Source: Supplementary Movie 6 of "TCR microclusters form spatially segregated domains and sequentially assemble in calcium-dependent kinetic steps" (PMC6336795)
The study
The authors drop living T cells onto coverslips coated with anti-CD3 antibody, which triggers the TCR, and use TIRF and TIRF-SIM (about 100 nm resolution, only the membrane next to the glass) to film signalling proteins at microclusters, the submicron protein clusters that form at the contact.

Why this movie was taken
It follows three microcluster proteins over time in one Jurkat T cell as it is being activated. ZAP70-Emerald (green) is the kinase that binds the phosphorylated TCR; Grb2-Apple (red) and SLP76-Halo-JF646 (blue) are adapters of the LAT signalling complex. Red plus blue overlap looks magenta. No mutation or drug is mentioned. It is a single merged TIRF-SIM panel, apparently a small, enlarged, pixelated part of the cell. One frame per second, 60 frames, so about 1 min; no clock or scale bar is seen in the frames supplied, and the time since contact and the temperature are not stated for this movie.

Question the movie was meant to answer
How do the positions of the GRB2 and SLP76 signals relate to the ZAP70 signal at microclusters, and does this change over time?

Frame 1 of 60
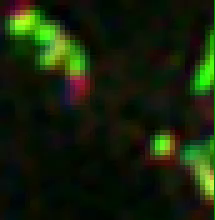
The T cell has already switched on receptor signalling where its membrane touches the anti-CD3 glass. From other work, Lck phosphorylates the engaged receptor's ITAMs, ZAP70 docks there, and the activated kinase phosphorylates LAT. Grb2 then binds LAT directly, while SLP76 arrives through Gads, building the complex that drives calcium, Ras and actin responses. ZAP70 therefore reports phosphorylated receptor, and Grb2 with SLP76 reports assembled LAT complex. The experiment asks whether kinase and adapters stay in one microcluster or occupy separate domains as activation proceeds.

ZAP70 is concentrated in a few compact clusters, one round and isolated, others joined into an irregular chain, with little in the membrane between them. Grb2 overlaps parts of several clusters, so some mixing exists. Yet at one end of the chain, Grb2 and SLP76 share a patch abutting ZAP70 but containing little of it, and a similar adapter-rich patch borders the opposite end. The isolated cluster has only a faint Grb2 fringe. Because the two patches lie on opposite sides of the ZAP70 signal, a uniform channel misalignment is unlikely to explain both. The LAT complex is probably partly segregated from the receptor here, but one frame cannot show whether it moved away or formed alongside.

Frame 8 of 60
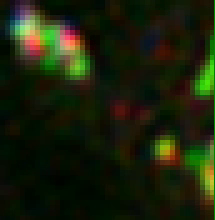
The adapter complex is mobile while the ZAP70-marked receptor domain stays anchored, probably because anti-CD3 fixed to the glass holds the TCR. The shared Grb2–SLP76 patch hugs the chain's end for about three seconds, then appears as a ZAP70-poor spot clear of it and moves roughly another cluster width in the next second. It then fades or splits, and I cannot track it reliably; its internal Grb2–SLP76 offset could reflect sequential exposure of a moving object. This favours departure of a LAT complex, although replacement by a passing LAT-bearing vesicle is possible. Cytoskeletal transport is a guess.

Meanwhile the chain recruits more adapter. Grb2 builds up over its middle, then Grb2 with SLP76 becomes prominent along one flank, and by now a second adapter-rich patch sits on the opposite flank. ZAP70 persists beneath, suggesting continued local LAT phosphorylation. The isolated cluster keeps a roughly steady amount of Grb2, strongest along one edge and without clear SLP76; the Grb2 looks relatively stronger mainly because the ZAP70 signal there falls.

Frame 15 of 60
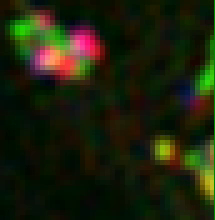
The chain's receptor and adapter domains are separating further: LAT complexes are gathering at its margins while ZAP70 stays roughly in place. At one end, where ZAP70, Grb2 and SLP76 overlapped, adapters thin out within about five seconds, leaving a mostly ZAP70-only domain. The adjacent Grb2–SLP76 patch slides along the flank toward the other end. The opposite patch dims briefly, then strengthens and bulges outward, with little ZAP70 at its outer edge. Opposite-side displacement argues against simple channel shift. New LAT assembly and lateral movement probably both contribute, since the patches brighten as they shift; actin pulling is a guess.

A faint Grb2–SLP76 spot crosses ZAP70-poor membrane, passes the isolated cluster and ends beside a ZAP70 cluster farther away. It may be the complex that left the chain, but a LAT-bearing vesicle remains possible, and docking is not shown. The isolated cluster stays put, with Grb2 but no clear SLP76, so not every cluster separates in step.

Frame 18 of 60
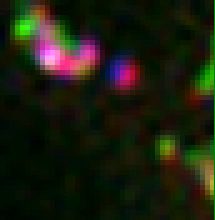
The receptor domain is shedding a piece of LAT complex, and this time the departure can be followed continuously. The outward-bulging Grb2–SLP76 patch stretches away from the ZAP70 chain, narrows to a bridge two seconds later, and by the third second has split. One part stays at the chain's end while the other is a free, compact spot with little ZAP70, heading the same general way as the earlier spot. ZAP70 remains in the chain, so LAT-bound adapters can leave without the kinase.

This strengthens departure over a passing vesicle for this event, although a LAT-bearing vesicle budding or leaving from the site is not excluded. The spot's motion is directed over these few seconds, so motor- or actin-driven transport is plausible but unproven. Grb2 leads and SLP76 trails, which could simply reflect sequential exposure of a moving object.

Meanwhile SLP76 strengthens with Grb2 along the other flank, consistent with continued complex assembly. The isolated ZAP70 cluster stays put with its Grb2 fringe.

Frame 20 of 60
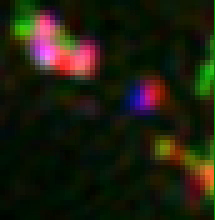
The detached LAT complex keeps travelling as a unit without its kinase. The free Grb2–SLP76 spot moves about the same distance in each of the two seconds, continuing away from the chain toward the isolated cluster, and neither adapter is visibly lost while ZAP70 stays near background. Persistent, evenly paced steps fit transport better than free diffusion, though whether an actin- or microtubule-linked motor or a moving vesicle carries it remains a guess. SLP76 still lies behind Grb2, but the offset swings sideways between frames. Sequential exposure of a curving path could explain that, so I would not read it as internal structure.

Meanwhile the chain remains productive after shedding this piece. Grb2 strengthens at the end that released the spot and beside the ZAP70-dominated opposite end, with SLP76 most evident on the flank. This suggests new assembly or redistribution of adapters. The isolated ZAP70 cluster stays put, and a thin Grb2 strip now links it to its neighbour, too recent to call a lasting connection.

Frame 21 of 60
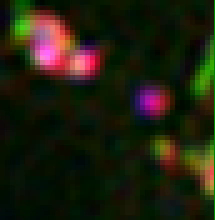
The free LAT complex appears to be slowing after its run from the chain. The spot's overall shift is short this second, yet Grb2 and SLP76 stay together in one compact object with ZAP70 still near background. The two adapters also overlap more than a second ago. That is what sequential exposure predicts for a slower object, so it supports reading their offset as motion rather than internal structure. One short step cannot tell a pause from an uneven stride, and docking at the isolated cluster is not shown.

In the chain, adapters are redistributing over a persistent receptor domain. Grb2 now spreads over the middle, where ZAP70 was more exposed, while the Grb2-rich bridge along the flank weakens and the end that shed the spot becomes a distinct lobe. This lobe still contains some ZAP70, so it is not yet a second departure. The Grb2 strip from the isolated cluster to its neighbour has largely broken, so that link was transient.

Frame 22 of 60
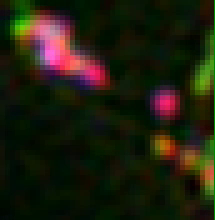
The chain is extending a second adapter-rich protrusion from the end that released the free complex. Last second this lobe held ZAP70, Grb2 and SLP76 together. Now Grb2 and SLP76 reach outward into a tip with little ZAP70, while ZAP70 stays behind in the chain. Because the tip is still continuous with the chain, this is separation in progress, not yet release. It suggests LAT complexes can leave one anchored receptor domain repeatedly, probably pulled by cytoskeletal forces, though new assembly at the tip could contribute.

The free Grb2–SLP76 complex picks up again: its step is about twice the last one and close to its earlier pace, so the previous second was a pause rather than an arrest. It nears the isolated cluster, still without clear ZAP70, but a dark gap separates them, so docking is not shown. The adapters are now nearly concentric although the step is longer, so exposure lag alone does not set their offset. SLP76 looks weaker relative to Grb2, but one frame cannot establish loss. The isolated cluster keeps ZAP70 in place and overlaps more with Grb2, still without clear SLP76.

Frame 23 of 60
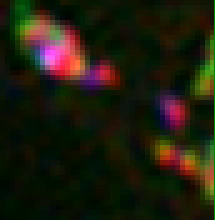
The chain is close to releasing a second LAT complex. Last second's continuous protrusion has pinched into a compact Grb2-rich tip with almost no ZAP70, still tethered to the chain by a thin, SLP76-rich neck. ZAP70 ends at the chain side of the neck, so kinase and adapters are being separated there, as before the first release. Behind it, Grb2 and SLP76 remain concentrated on the chain's flank, consistent with continued assembly. Repeated pulling on an anchored receptor domain is the likeliest explanation, but what does the pulling remains a guess.

The first free complex keeps moving toward the isolated cluster and its neighbour without docking. The ZAP70 pattern as a whole holds its place over the same second, so this step is real movement rather than drift. SLP76 again trails Grb2, which exposure lag could produce. The complex is dimmer in Grb2, which could mean adapter loss or movement away from the glass.

Grb2 again links the isolated cluster to its neighbour, so that connection recurs rather than simply breaking.

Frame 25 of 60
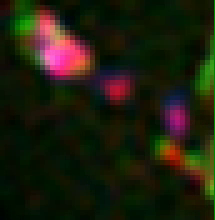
The chain has released a second LAT complex, so one anchored receptor domain can shed adapter repeatedly. The neck gives way within a second, leaving a compact Grb2–SLP76 spot behind a dim gap. The spot then makes a longer step along much the same route as the first complex, without clear ZAP70. A shared route suggests a common directional pull, perhaps a cytoskeletal track or actin flow, rather than free diffusion. SLP76 and Grb2 lie closer together during the short step and farther apart during the longer one, which exposure lag would predict.

The first complex has slowed to about half its last step, with its leading edge now almost touching the isolated cluster. Its Grb2 signal recovered at the intervening time point, so the earlier dimming was not lasting adapter loss.

In the chain, Grb2 draws back from the far end, exposing ZAP70, while abundant Grb2–SLP76 remains near the release site, consistent with redistribution plus continued assembly.

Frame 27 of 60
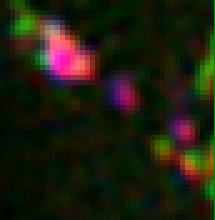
The two released LAT complexes keep travelling the same way without their kinase. The first resumes, with its longer step in the second interval, and slips past the isolated cluster's side toward the neighbouring ZAP70 cluster. It stays compact and ZAP70-poor, so no docking is visible yet. The second advances by one full step and then a shorter one, with SLP76 now more evident relative to Grb2, so shedding did not strip this adapter. SLP76 still trails, yet the separation is at least as large as the shorter step, so exposure lag is unlikely to explain all of it; a fixed offset between channels or an uneven adapter distribution is possible.

In the chain, adapters draw farther from the far end, leaving ZAP70 exposed there, and concentrate near the release site, where ZAP70 still overlaps. A faint Grb2 extension there vanished within a second, so no third release is shown. Grb2 also thins between the isolated cluster and its neighbour and gathers on the neighbour, probably by local redistribution.

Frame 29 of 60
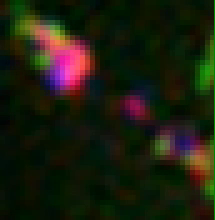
The first released LAT complex loses its compact form as it reaches the gap between the isolated cluster and its neighbour. It dims and spreads into a Grb2–SLP76 arc around the isolated cluster, and a second later an SLP76-rich spot sits between the two ZAP70 clusters, with Grb2 weaker and partly toward the neighbour. The isolated cluster, until now without clear SLP76, shows all three proteins at both time points. Adapters may be passing from the arriving complex to these receptor domains, though blurred overlap, local recruitment or break-up could look the same.

The second complex follows in two modest steps, still without clear ZAP70. SLP76 becomes weaker but more centred on Grb2, so the earlier offset was not a fixed internal arrangement.

In the chain, Grb2 spreads back toward the far end, reversing its retreat. The release end stays adapter-rich, with SLP76 concentrated along one flank and ZAP70 mostly behind or beside it; a brief bulge there retracts without a third release.

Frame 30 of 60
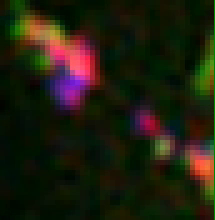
The chain is separating a third adapter-rich domain, this time from its flank. SLP76, which was packed against the flank with Grb2, now extends outward as a lobe with Grb2 toward its tip and little ZAP70. A weaker zone has opened between part of this lobe and the Grb2-rich body, but they remain joined, so this is separation in progress, not release. The body keeps Grb2 over ZAP70, and Grb2 strengthens toward the far end, so adapter composition now differs within one chain, probably through uneven LAT assembly and pulling.

The second free complex takes a longer step and nearly touches the isolated cluster, still ZAP70-poor. SLP76 trails again, which exposure lag could produce.

The SLP76-rich remnant of the first complex is gone from between the two clusters, while Grb2 brightens over ZAP70 in the neighbour. Merging is possible, but SLP76 rises only slightly there, so break-up or local Grb2 recruitment fits too. The isolated cluster keeps the SLP76 it gained two seconds ago, so that gain is outlasting the first complex's visible remnant.

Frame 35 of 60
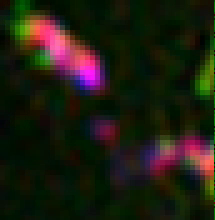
The chain completes its third release, and this LAT complex then comes apart in transit. Its flank lobe thins to an SLP76-rich neck within a second, is free the next, and stretches along its path with Grb2 leading and little ZAP70. It then resolves into a slower Grb2–SLP76 spot and a Grb2-richer piece ahead, which fades to a diffuse smear near the isolated cluster. Stretching before splitting suggests uneven pulling, though two vesicles or partial loss from the TIRF field could look similar.

The second complex reaches the isolated cluster and is no longer separately visible. For about four seconds, Grb2 and SLP76 instead surround or overlap its persistent ZAP70, with SLP76 highest at the last of these. At least a stay of a few seconds is shown; whether the complex is bound there, slowed in passing or joined by local recruitment is not.

In the chain, Grb2 and especially SLP76 rebuild at the release end while ZAP70 stays exposed at the far end and on a flank spot. Receptor signalling there probably keeps replenishing LAT complexes.

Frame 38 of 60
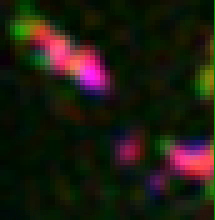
The isolated receptor cluster fails to hold the LAT complex that reached it. Grb2 and SLP76 gather along its edge with SLP76 trailing, condense a second later into a bright patch on its far side, then join the adapters at the neighbouring cluster, where both adapters brighten as the isolated cluster loses them. ZAP70 stays where it was, largely stripped of adapter. The LAT complex therefore slides past anchored receptor and probably merges with another adapter assembly, although local recruitment may add to the brightening.

Two smaller Grb2–SLP76 pieces follow, both ZAP70-poor. One moves in steady steps at about the pace of the earlier complexes. The other is compact again where the smear lay and heads toward the neighbour, so that fading was probably not disassembly; its weaker Grb2 leaves its identity uncertain.

In the chain, Grb2 draws back from the far end, exposing ZAP70, while the Grb2–SLP76-rich release end pushes slightly outward, with no fourth release yet.

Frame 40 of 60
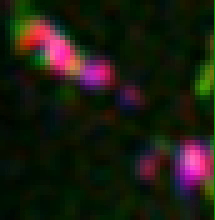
The chain sheds a fourth LAT complex, smaller and fainter than the earlier three. A weak Grb2–SLP76 spot appears just beyond the release end, with Grb2 leading, and a second later it is compact, ZAP70-poor and farther along the shared route. No neck was visible, so origin from the chain is inferred. The remaining release end becomes a larger ZAP70-poor lobe, Grb2 outward and SLP76 inward, still joined to the chain. Repeated shedding fits continued LAT assembly plus directional pulling.

Farther along, one earlier piece keeps an even pace as it skirts the isolated cluster, still without clear ZAP70. The other stretches toward the neighbour and is no longer separate, while SLP76 strengthens along the neighbour's near edge. Merging of adapter assemblies is likely, though local recruitment could contribute. The isolated cluster's ZAP70 is now faint. Every ZAP70 cluster in view has dimmed together, to roughly half its starting signal or less, so photobleaching probably accounts for most of this, with an extra local dip here.

Grb2 also returns to the chain's far end without matching SLP76, so adapter composition there remains uneven.

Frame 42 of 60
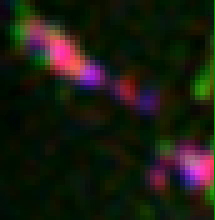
The chain is shedding a fifth piece of LAT complex close behind the fourth. The ZAP70-poor lobe at the release end stretches outward with Grb2 leading. A second later its Grb2-rich tip stands apart as a compact spot, still joined by a faint trace of SLP76, while an SLP76-rich stump stays on the chain. Release is nearly complete, and stretching before parting again fits pulling on an adapter assembly tied to anchored receptor.

The fourth piece advances in two similar steps, and in the second its Grb2 falls so that SLP76 dominates. The piece is so faint that one low Grb2 reading cannot show unbinding.

The isolated cluster's ZAP70 strengthens again, so its earlier dip was not lasting kinase loss. The complex skirting it takes a longer step, then nearly stalls just past it. In the neighbour, adapters shift along the common direction, SLP76 trailing. Grb2 leaves the chain's far end again, exposing ZAP70.

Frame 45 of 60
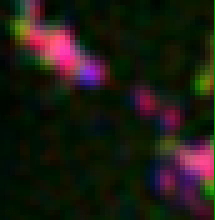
The chain completes its fifth LAT-complex release, and both recent pieces travel on without their kinase. The SLP76 trace to the chain is gone within a second, and the fifth piece becomes a compact Grb2–SLP76 spot taking uneven steps, shortest in the second interval. The fourth stays just ahead, dims with little progress in that same interval, then advances close to the isolated cluster. Shared pauses suggest a common carrier, probably cytoskeletal; the ZAP70 clusters hold position meanwhile, so drift is not the cause. The fourth piece shows Grb2 again, so both adapters are still with it.

The release end regains Grb2 over its SLP76-rich stump, consistent with resupply, but does not release a sixth piece. Grb2 also spreads back over ZAP70 at the far end, where more adapter appears just beyond it, perhaps arriving from outside the view.

The isolated cluster keeps ZAP70 with fluctuating Grb2. The piece past it moves little, while the neighbour extends a faint, ZAP70-poor adapter strand, so shedding may not be unique to the chain.

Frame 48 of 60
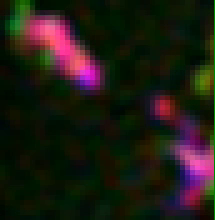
The chain takes in adapter at one end, so it is probably a way station as well as a source. The Grb2-rich patch that lay just beyond the far end slides in beside its ZAP70 in the first second. It then joins the adapter-rich body in the next, leaving ZAP70 behind, exposed at the end and on a flank spot. My notes probably credited too much of the resupply to local LAT assembly, although both could contribute. Grb2 returns over the SLP76-rich release end, with no sixth release.

The fifth piece advances in short, fairly even steps, with SLP76 weaker and trailing. The fourth becomes SLP76-richer and skirts the isolated cluster, then stretches into a strand joined to the neighbour's adapters. The piece past that cluster moves again, becoming Grb2-richer along the neighbour's flank. This common direction supports shared transport.

The isolated cluster's ZAP70 fades to near background, but it recovered before, so kinase loss is uncertain.

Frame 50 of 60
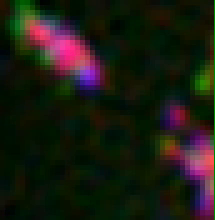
The chain appears to pass incoming adapter along its length, supporting the way-station idea. The Grb2–SLP76-rich part of its body shifts from beside the far end to the middle over two seconds, toward the release end. Grb2 spreads back over ZAP70 at the far end and beside the flank, so local recruitment probably contributes as well. The release end keeps an SLP76-rich core with Grb2 at its outer edge, but sheds no sixth piece.

The isolated cluster regains ZAP70 within a second, so its fading was not lasting kinase loss. Grb2 joins it a second later, with a Grb2 link to the neighbour but no clear SLP76. Grb2 can therefore return without a visible full adapter complex.

The fifth piece takes two short, similar steps past this cluster, still ZAP70-poor, with SLP76 trailing more clearly. The fourth's strand shortens into the neighbour's adapters, making merger likely. The neighbour's outlying SLP76-rich strand also shifts along the common route, consistent with shared transport or flow.

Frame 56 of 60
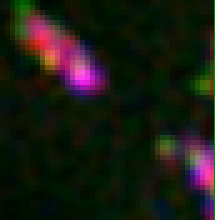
The chain keeps passing adapter along its anchored receptor domain, and the load now piles up at the release end. The Grb2–SLP76-rich body moves from the middle to that end over about three seconds and becomes a bright, ZAP70-poor lobe there, with SLP76 fluctuating at its core. ZAP70 stays at the far end and on the flank spot. Grb2 is strong over that spot and beside the far end, without matching SLP76, so fresh recruitment probably adds to transport. Grb2 edges briefly beyond the lobe, but no sixth release follows.

The fifth piece creeps forward for three seconds as its Grb2 weakens, then stretches into the neighbour's near edge and is no longer separate. Merger is likely, though the piece fades as it joins, so partial disassembly or loss from the TIRF field is possible. The neighbour's adapters also shift along the common route, leaving ZAP70 more exposed at its near edge, so separation there resembles the chain's. The isolated cluster's ZAP70 dims and returns in place, again without clear SLP76.

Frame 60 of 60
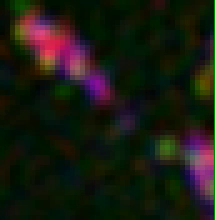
The chain sheds a sixth small LAT complex and has nearly parted with a seventh, so the adapter pile-up at its end was a prelude to release. Grb2 edges past the lobe first, and a second later a faint Grb2-SLP76 spot lies beyond it. The spot compacts with Grb2 leading, then takes a longer step toward the isolated cluster and dims, still without clear ZAP70. Behind it, the lobe stretches into an SLP76-rich piece with a Grb2-rich tip, narrowly joined to the chain as the movie ends. ZAP70 stays on the chain side of that neck.

Grb2 spreads back over the flank spot and far end, consistent with continued recruitment. The isolated cluster gains adapter overlap and a Grb2 link only briefly, ending mostly ZAP70-only.

Over the minute, adapters assemble or gather on anchored receptor, then repeatedly leave in a shared direction while ZAP70 remains. Directional transport is well supported here; its carrier, and whether pieces are membrane clusters or vesicles, is not.

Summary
Receptors held by anti-CD3 on the glass act as fixed signalling sites. From other work, ZAP70 bound there phosphorylates LAT, which gathers Grb2 directly and SLP76 through Gads, and receptor and LAT assemblies sit in adjacent, separate domains (PMC7870797). At 0 s ZAP70 dominates the clusters, with Grb2 overlapping parts of them and small Grb2–SLP76 patches at the chain's ends. One of these leaves by about 4 s and is then lost from view. By 20 s adapters cover much of the chain, having shifted along it toward the release end over unmoving ZAP70. The chain then repeatedly stretches out ZAP70-poor adapter lobes that pinch off. Clear releases occur near 17, 23, 31 and 42 s. Smaller ones near 38 and 57 s are less certain in origin, and another lobe is still attached at 59 s. The pieces travel in a common direction, on nearly straight paths, at roughly half a cluster diameter per second, past or around the isolated cluster, and several probably merge with adapters at its neighbour. The chain refills by local recruitment and by adapter arriving at its far end. ZAP70 stays in place throughout. Its signal falls to about a third in every cluster alike, as in another ZAP70 movie of this study, so most of the dimming is probably photobleaching rather than kinase loss. Directed transport is likely; its carrier is unknown.

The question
Grb2 and SLP76 start partly overlapping or bordering ZAP70, then repeatedly separate from it by moving laterally. At frame 1, most ZAP70 is adapter-poor, with a Grb2–SLP76 patch at the chain's end. At frame 21, adapters overlap the chain while a free Grb2–SLP76 spot has almost no ZAP70. Frames 18, 25, 35 and 45 support departure, and frames 42 and 60 show lobes extending with ZAP70 left behind. Separation also grows overall, mainly for SLP76: about 0.8 of its signal lies on the ZAP70 areas during frames 6–15, but about 0.6 during frames 26–45, while Grb2 stays near 0.7. It is not a single final step, because adapters also return over ZAP70. The movie answers clearly for this small region, but only partly overall: one cell, unknown contact time, and LAT and the membrane are not labelled.

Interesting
1. Grb2 almost always leads and SLP76 trails in moving pieces. The gap tends to grow with speed, as sequential exposure predicts, but it also persists during slow steps, so a fixed offset between channels or real polarity may add to it. Confidence in polarity is low. Swapping channel order, imaging simultaneously or filming multicolour beads would test it.

2. The chain releases pieces several times along one route and takes in adapter at its far end. It may be a relay station on a flow or track, as well as an assembly site. If clusters are 100–200 nm wide, the pieces move at very roughly 50–120 nm/s, the same order as the 46 nm/s average for receptor clusters in Jurkat cells (PMC12936205). LAT condensates can bind and move with actin (PMC6624021), while vesicles travel on microtubules between microclusters (PMC5964120). I am fairly sure of repeated release, less sure of relay, and the speed only hints at actin. Photoactivating LAT at the far end, labelling actin and microtubules, and acutely blocking actin flow or motors would separate these ideas; a membrane or vesicle marker would show what moves.

3. The isolated cluster often holds Grb2 without clear SLP76, and passing complexes bring SLP76 there for only about ten seconds. Grb2 may bind there through partly phosphorylated LAT or through Shc, which has been found with Grb2, CD3ζ and ZAP70 (PMC4378308). Confidence is moderate for the pattern, low for the cause. Imaging LAT and Gads, with LAT tyrosine or Grb2 SH2 mutants, would test it.

